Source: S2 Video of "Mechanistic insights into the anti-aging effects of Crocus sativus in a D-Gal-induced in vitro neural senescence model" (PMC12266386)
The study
The authors use cultured human SH-SY5Y neuroblastoma cells exposed to D-galactose (D-Gal), a reducing sugar used to model ageing in neural cells, and test what pretreatment with a hydroalcoholic saffron extract does in this model.

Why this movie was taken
It is the D-Gal-only condition of a set of three; the other two show untreated control cells and cells given saffron extract before D-Gal. In the study's protocol D-Gal is 200 mM for 24 h; whether filming was during or after that exposure is not clearly stated. Live cells on coated glass-bottom wells were imaged by label-free holotomography (Nanolive 3D Cell Explorer-fluo, dry 60x/0.8 objective). There is no dye or fluorescent marker: the method images the unstained cells by their optical properties, shown here in grey. Single panel. Images were acquired every 10 min; the total duration, the real time per movie frame and the scale are not given, and no clock or scale bar is visible in the two frames supplied.

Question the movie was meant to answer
What do the shape, internal appearance and behaviour of SH-SY5Y cells look like over time under D-Gal?

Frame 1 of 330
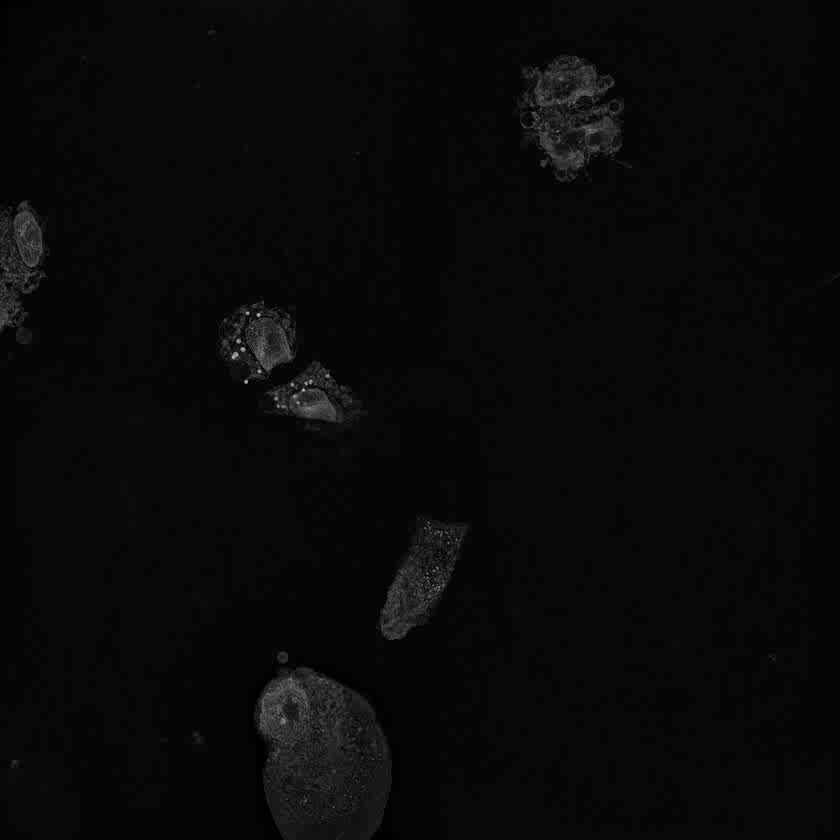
SH-SY5Y cells are neuroblast-like tumour cells that normally spread on a coated surface, extend short neurites, touch neighbours and divide. In other work, excess D-galactose glycates proteins and its metabolism generates hydrogen peroxide and galactitol, straining mitochondria and redox defences; 200 mM sugar can also be an osmotic load. The movie asks how living cells look and behave under that load. Contrast comes from refractive index, so dense structures stand out without a label.

The population is already sparse and looks stressed, though exposure time is uncertain and one frame cannot separate D-Gal damage from low seeding. No cell has an obvious long neurite. Two neighbouring compact cells hold prominent nuclei and round, dense cytoplasmic bodies, probably lipid droplets, which often accumulate when oxidative stress impairs fat oxidation. The cell below them is elongated, with fine granules concentrated toward one end, perhaps vesicles or small droplets. The largest cell has an off-centre nucleus and a broad, smooth-edged, finely granular body; it could be swelling as volume control fails, or be an enlarged senescent-like cell. The distant cluster is surrounded by rounded protrusions resembling membrane blebs, suggesting cortical damage and possibly dying cells. Time will show which cells still move.

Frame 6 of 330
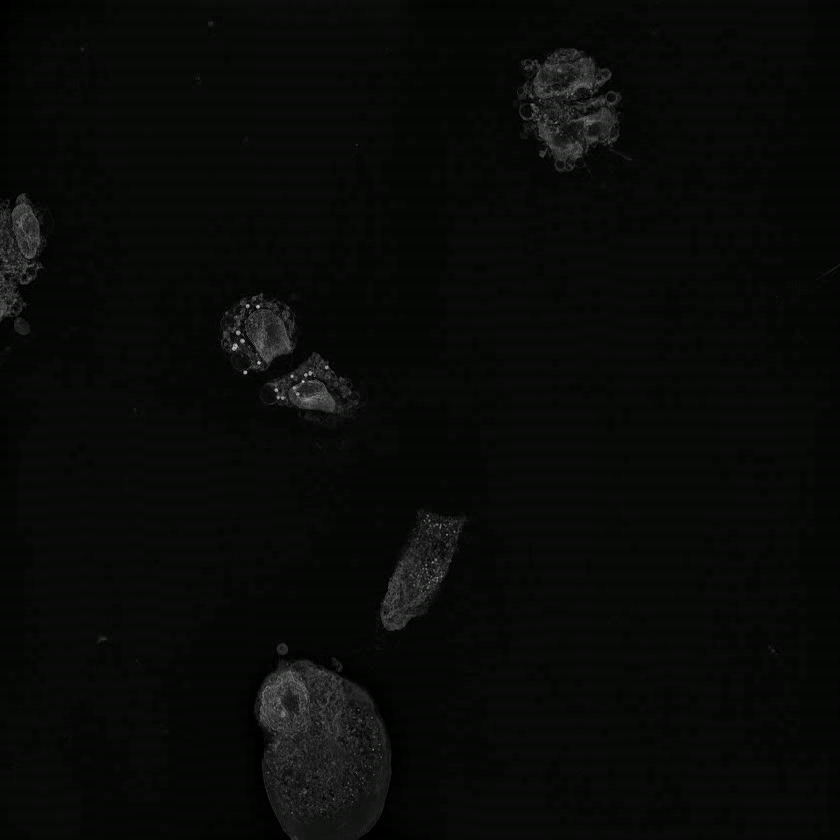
The cells hold their shape and position relative to one another. Their shared shift is stage drift, so none has visibly migrated, divided or extended a neurite. Loose bodies in the medium stay put for two or three movie frames and then jump, so each acquisition is probably shown two or three times and only about 20 minutes have passed, too short to call the cells arrested.

The lower of the two compact cells now shows a round, low-density compartment with a thin rim at its tapered end. It could be a fluid-filled vacuole from a swollen endosome or lysosome, or a bleb where membrane has lifted off the actin cortex. It need not have just formed, because the coarse compression of the opening frames hides such faint rims. Its neighbour already held a similar compartment. The dense, droplet-like bodies persist in both, so they look like stable stores.

A small irregular body beside the upper margin of the largest cell changes place between acquisitions, as loose debris would. That cell shows no obvious swelling. The distant cluster keeps its rounded protrusions, suggesting stalled blebs rather than rapid bleb cycling, though sampling may miss fast cycles.

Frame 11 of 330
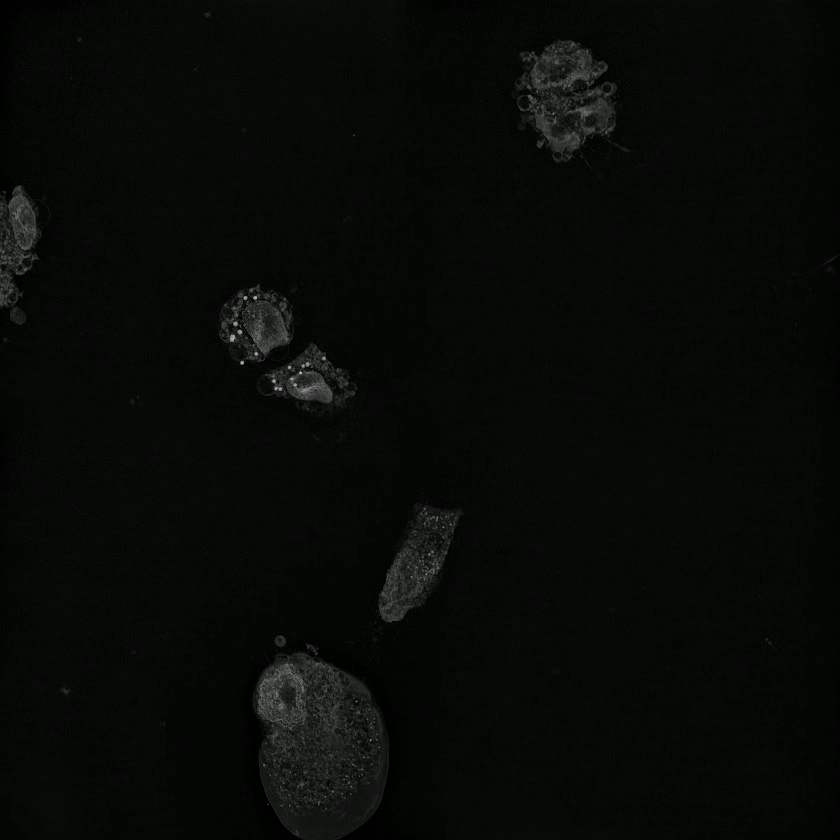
The elongated cell shows little sign of internal transport. Its small dense granules, mostly along one side, keep the same relative arrangement over about half an hour while the cell becomes slightly shorter. In living cells organelles are constantly pushed about by motors and other ATP-driven activity, and in T cells ATP depletion slows intracellular diffusion (PMC7514293). In the untreated movie of this study the internal pattern is largely unrecognisable after 20 minutes. A stalled or gelled cytoplasm is therefore likelier here than active trafficking. Faint strands at its narrow end may be retraction fibres, adhesions left behind by an earlier pull-back.

The two compact cells also keep their larger droplets in almost the same arrangement. The thin-rimmed compartment in the lower one persists, which does not separate vacuole from bleb.

The largest cell has not clearly swollen. Its granules stop short of a smooth outer margin, so it could be a spread lamella rather than a swollen edge. The irregular body above it shifts along the margin toward the round one, more like loose or tethered debris than a growing protrusion. The distant cluster still shows persistent blebs.

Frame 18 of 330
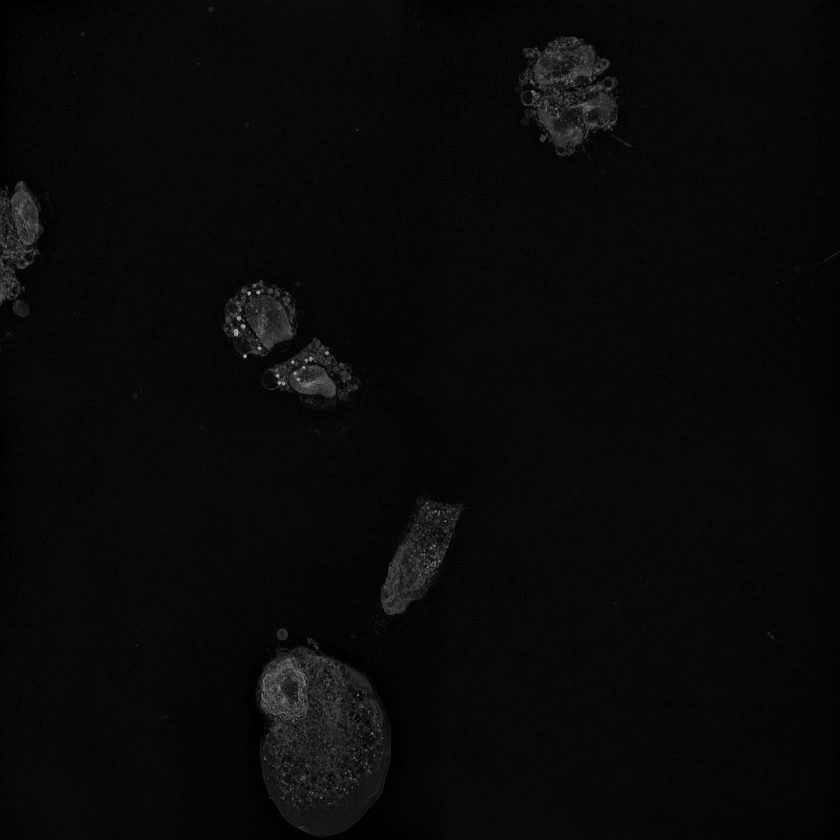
The cells remain attached but nearly static: none crawls, divides or sends out a neurite, and their common shift is again stage drift. A little over an hour has probably passed, long enough for quiet edges to suggest weak protrusive activity, though the sugar cannot be blamed from this movie alone.

The elongated cell's granules keep their relative places, so transport through its cytoplasm still looks stalled. Its outline, and those of the compact pair and the cluster, draw in by a few percent since the last note while the distances between cells hold, so these are slowly contracting cells rather than moving ones. The nucleus of the upper compact cell also becomes less dense while the droplets beside it stay sharp, perhaps by hydration or loss of nuclear protein.

The largest cell is the exception: its fine texture begins to coarsen as small low-density spaces open among the granules. Its outline is not swelling, which argues against fast osmotic failure of the whole cell. The irregular body above it now keeps its place beside the margin, so tethered or stuck debris is likelier than loose debris. The distant cluster's blebs and thin basal strands persist.

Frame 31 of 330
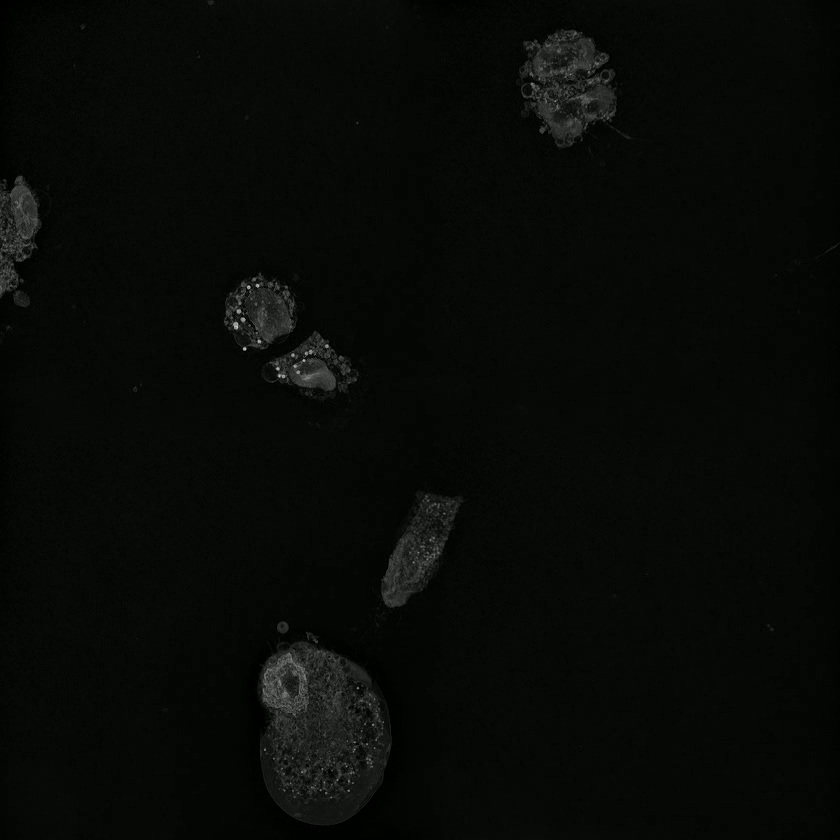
The largest cell is becoming vacuolated. Round, low-density spaces have grown or merged among its granules, mostly in the lower and outer cytoplasm, turning the once fine texture coarse and foamy. The change builds gradually. Because its outline barely changes, water and solute are probably being redistributed into compartments rather than the whole cell swelling. Swollen endosomes or lysosomes, or dilated ER, could produce this. Trapped sugar might draw in water, but the movie cannot identify the membrane or the cause. A focus change is less likely, since neighbouring cells keep their appearance.

The off-centre body I called a nucleus has a dense ring around a low-density core, so that identification is uncertain; an engulfed or overlying cell is also possible.

The elongated cell's granules hold the same arrangement, so the largest cell is the only one whose interior is visibly reorganising. The compact pair keeps its droplets and thin-rimmed compartment, and the distant cluster its blebs, so the vacuolation is not population-wide. Those cells draw in slightly again, and both nuclei of the pair keep losing density, a slow loss of water or protein rather than active behaviour.

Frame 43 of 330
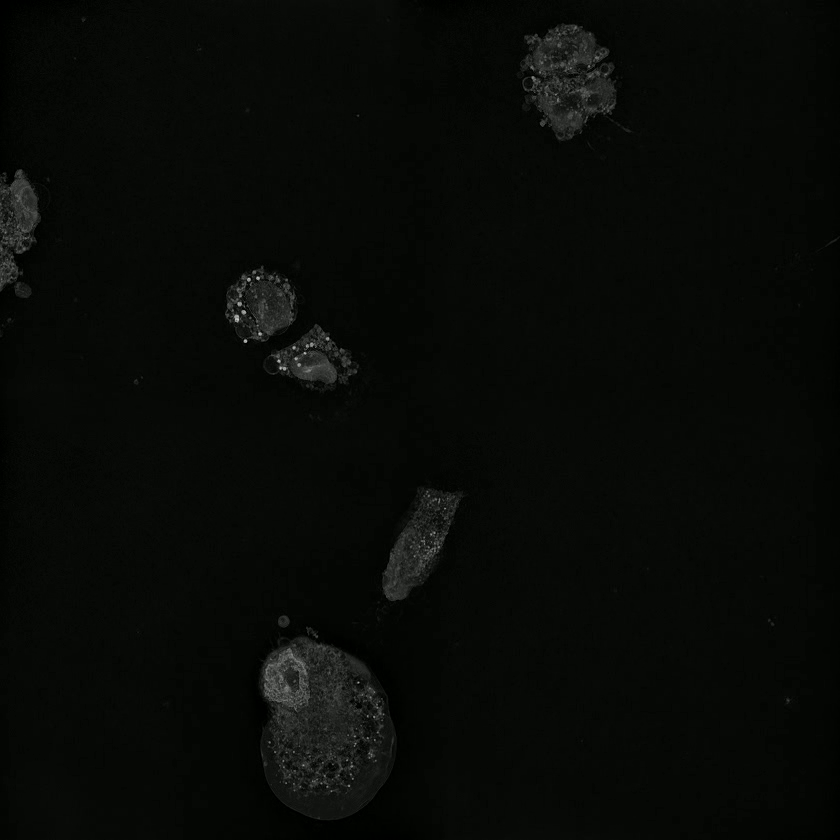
The largest cell's vacuolation is still advancing slowly rather than running on toward rupture. The low-density spaces in its lower cytoplasm open a little further, and those along its outer flank persist, with no sign of one giant vacuole forming. That fits compartments that swell and fuse, as endosomes or lysosomes can.

The same cell's smooth, granule-free border is slightly broader along that flank and less dense than before, with the outline bulging gently outward while the granules stay behind. Thinning or dilution of the peripheral cytoplasm fits water entry or a rounding cortex better than new lamellar spreading; the intact edge argues against membrane failure. The dense-ringed body beside it persists, with a narrower core, so its identity remains open.

The elongated cell's granules keep their places inside a slowly contracting outline. The compact pair keeps its droplets and thin-rimmed compartment while its nuclei fade further toward the density of the cytoplasm. The distant cluster keeps many of its blebs as its body contracts. No cell divides, crawls or extends a neurite.

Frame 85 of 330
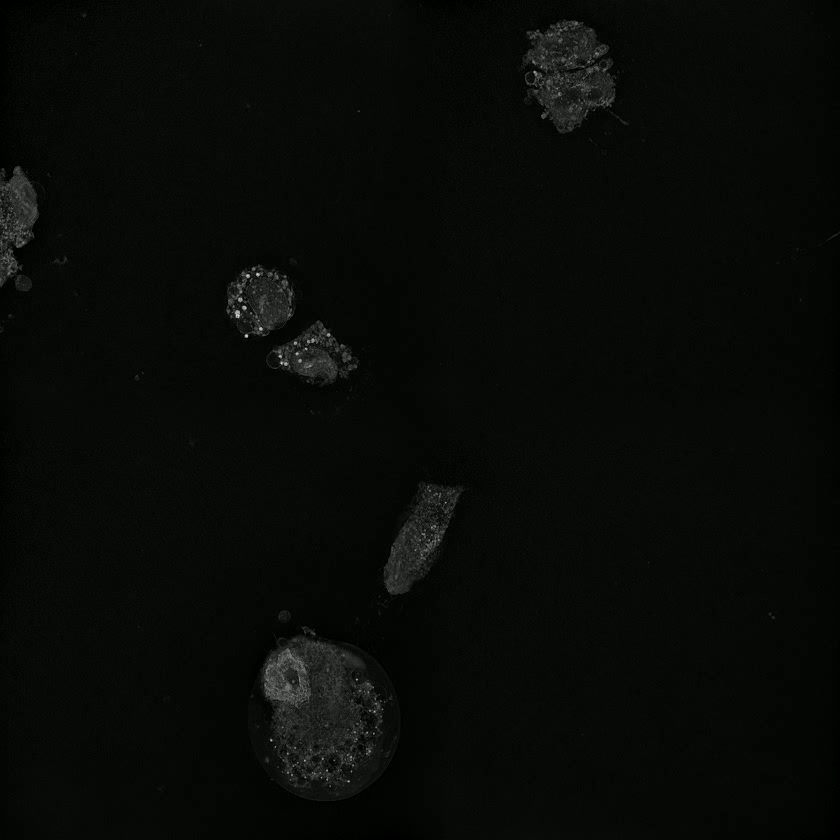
The largest cell now looks like it is losing control of its cortex. Its clear border widens gradually, then forms a thin-edged, nearly circular envelope around the granular body, including the flank beside the dense-ringed body where the margin had been tight. The cell becomes about 9% wider and 10% shorter, so its footprint rounds up without growing, and the envelope fades. This fits plasma membrane lifting off weakened cortical actin as water enters and dilutes the peripheral cytoplasm, as in oncotic injury, although a true volume gain cannot be seen without cell height. Lamellar spreading looks unlikely. The granules and vacuoles stay behind, probably held by remaining cytoskeleton, and the continuous rim shows no visible rupture. The low-density spaces inside keep enlarging.

In the compact pair the nuclei lose contrast with the cytoplasm, most clearly in the lower cell, where small spaces also appear beneath the nucleus. Droplets next to them stay sharp, so nuclear hydration, chromatin loosening or leakage of nuclear protein is likelier than a focus shift. The distant cluster loses some peripheral blebs, by retraction, detachment or leaving focus. The pair, the cluster and the elongated cell have each drawn in by another 3 to 6%, and the elongated cell's granules still hold their pattern.

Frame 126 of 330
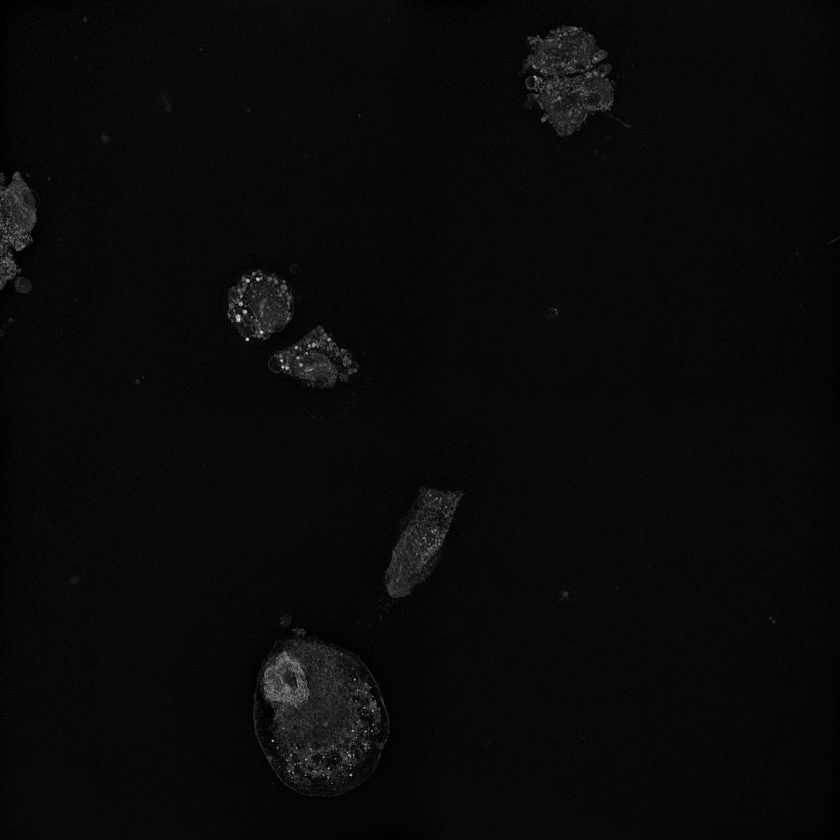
The largest cell's envelope now gives way and draws back. It fades further, one acquisition with the cell shifted and blurred passes, and then a sharp thin rim stands clear of the granular body around an almost empty margin, at about 7 hours. The nearly circular envelope afterwards becomes a narrower oval. The cell's footprint falls by about a tenth. If only water were leaving, the shrinking envelope should become denser; instead it looks emptier, so leakage of cytoplasmic solute and protein through a permeable membrane is likelier than regulatory volume decrease. The focus of this cell changes at the same moment, so the emptying may be exaggerated. Once the rim has formed, the granules around it also become nearly fixed, as if the remaining cytoplasm had set. In regulated necrosis in other cells, membrane permeabilisation can follow metabolic death (PMC10657445), but no marker reports either here.

The low-density spaces stay open in the lower cytoplasm. The elongated cell's granules keep their places. The compact pair keeps its droplets and thin-rimmed compartment while contracting a little, and the distant cluster stays rounded up. No cell divides, crawls or grows a neurite. Small bodies come and go in the medium, but none can be traced to a cell here.

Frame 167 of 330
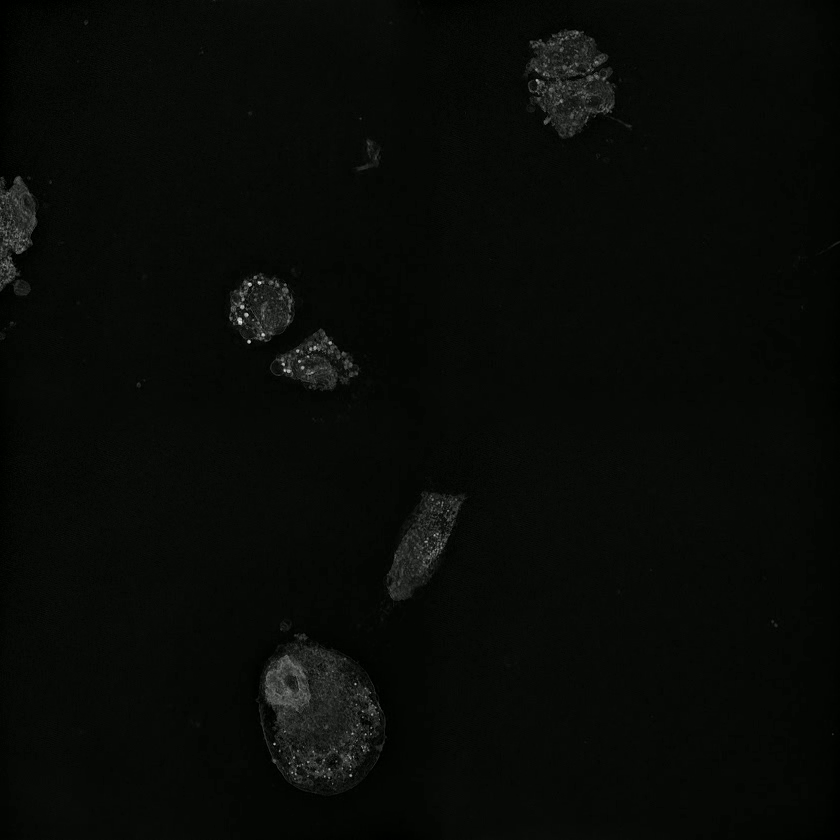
The largest cell keeps drawing in its collapsed envelope, gradually. Its rim narrows further, mainly across the short axis, and sits closer to the granular cytoplasm along the outer flank, while the cell's length changes little. Its granules now hold their pattern, so the shrinkage looks passive, with water and solute leaving a cell whose contents no longer circulate; regulated volume recovery cannot be excluded without a membrane marker. Low-density spaces persist in its lower cytoplasm, so the vacuolation has not resolved. The dense-ringed body begins to lose contrast and looks more filled in, perhaps by slow reorganisation or a change in focal level.

The nuclei of the compact pair are now hardly denser than the cytoplasm around them, although the droplets beside them remain sharp. This loss of nuclear contrast fits leakage or dilution of nuclear material, as in dying cells, more than defocus. The elongated cell's granules stay where they were. The distant cluster shows a clear cleft between two lobes, probably neighbouring cells; the cleft was already present, so this is not evidence of division. No cell crawls or grows a neurite.

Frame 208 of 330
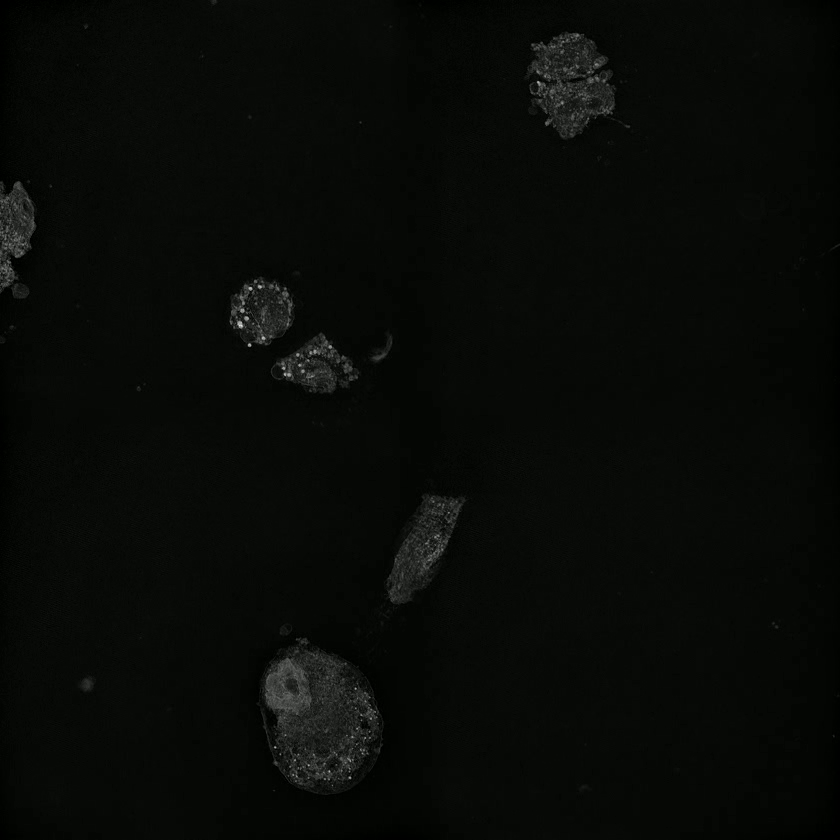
The largest cell is still contracting, but more slowly. Its rim narrows a little more along the outer flank and its footprint falls by about 6%, against a tenth over the preceding interval. The larger low-density spaces in its lower cytoplasm become somewhat less distinct while the dense granules remain, perhaps because the compartments are squeezed as the cell shrinks, although a slight focus change could soften them too. A leaky cell deflating toward equilibrium would look like this; recovery of a living cell would have to show renewed movement, and its granules hold their pattern.

The elongated cell's granules also keep their arrangement, although the texture looks finer as contrast softens. The compact pair keeps its droplets and thin-rimmed compartment, but the lower cell's nucleus is now less dense than the surrounding cytoplasm. The distant cluster contracts slightly and is otherwise unchanged.

An angular fragment appears at scattered positions around the pair, changing orientation and focus, so it is probably tumbling in the medium rather than migrating.

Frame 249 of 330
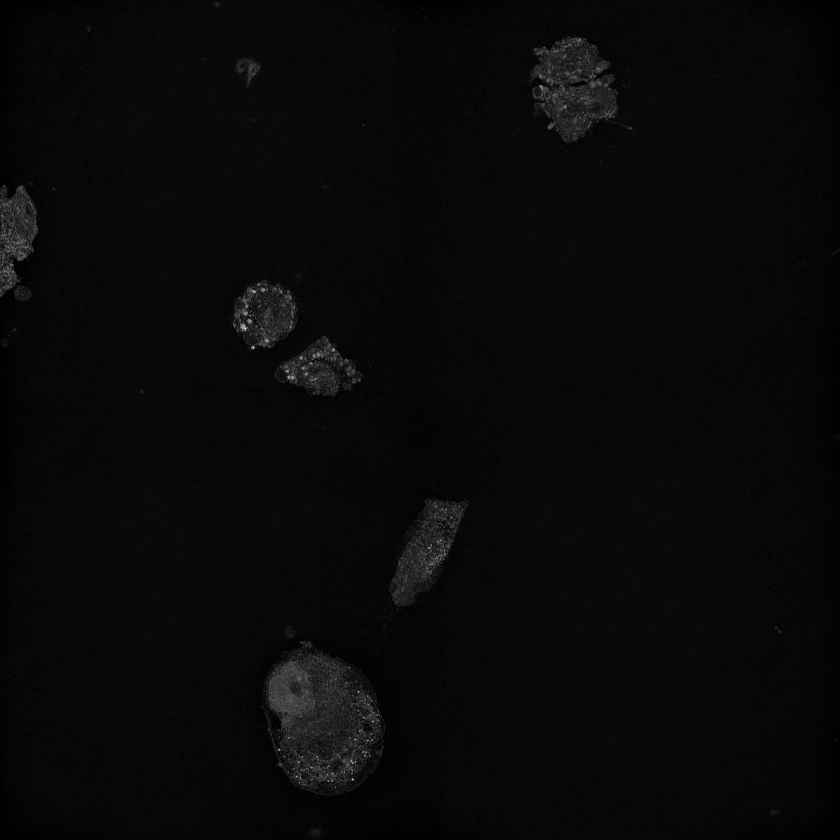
The largest cell is close to its final size: its rim and length barely change and its footprint falls by only about 3%. That excludes ongoing runaway swelling, but cannot tell a regulating cell from a leaky one near equilibrium. Low-density spaces remain recognisable in its lower cytoplasm for most of the interval. They soften mainly at the end, when the dense-ringed body's core also looks smaller. Droplets in the compact pair and strands beside the elongated cell fade at the same point, so a shared focus change probably contributes, and this is weak evidence for vacuole recovery.

The elongated cell keeps its granules in the same places within a slightly smaller outline, so there is no sign of internal transport. The pair keeps its droplets and thin-rimmed compartment, and the distant cluster its cleft and blebs. No cell crawls, divides or grows a neurite. Stillness of both the cell edges and the organelles now looks sustained over most of a day, which fits cells that are dead or metabolically shut down better than cells that are merely slow to crawl.

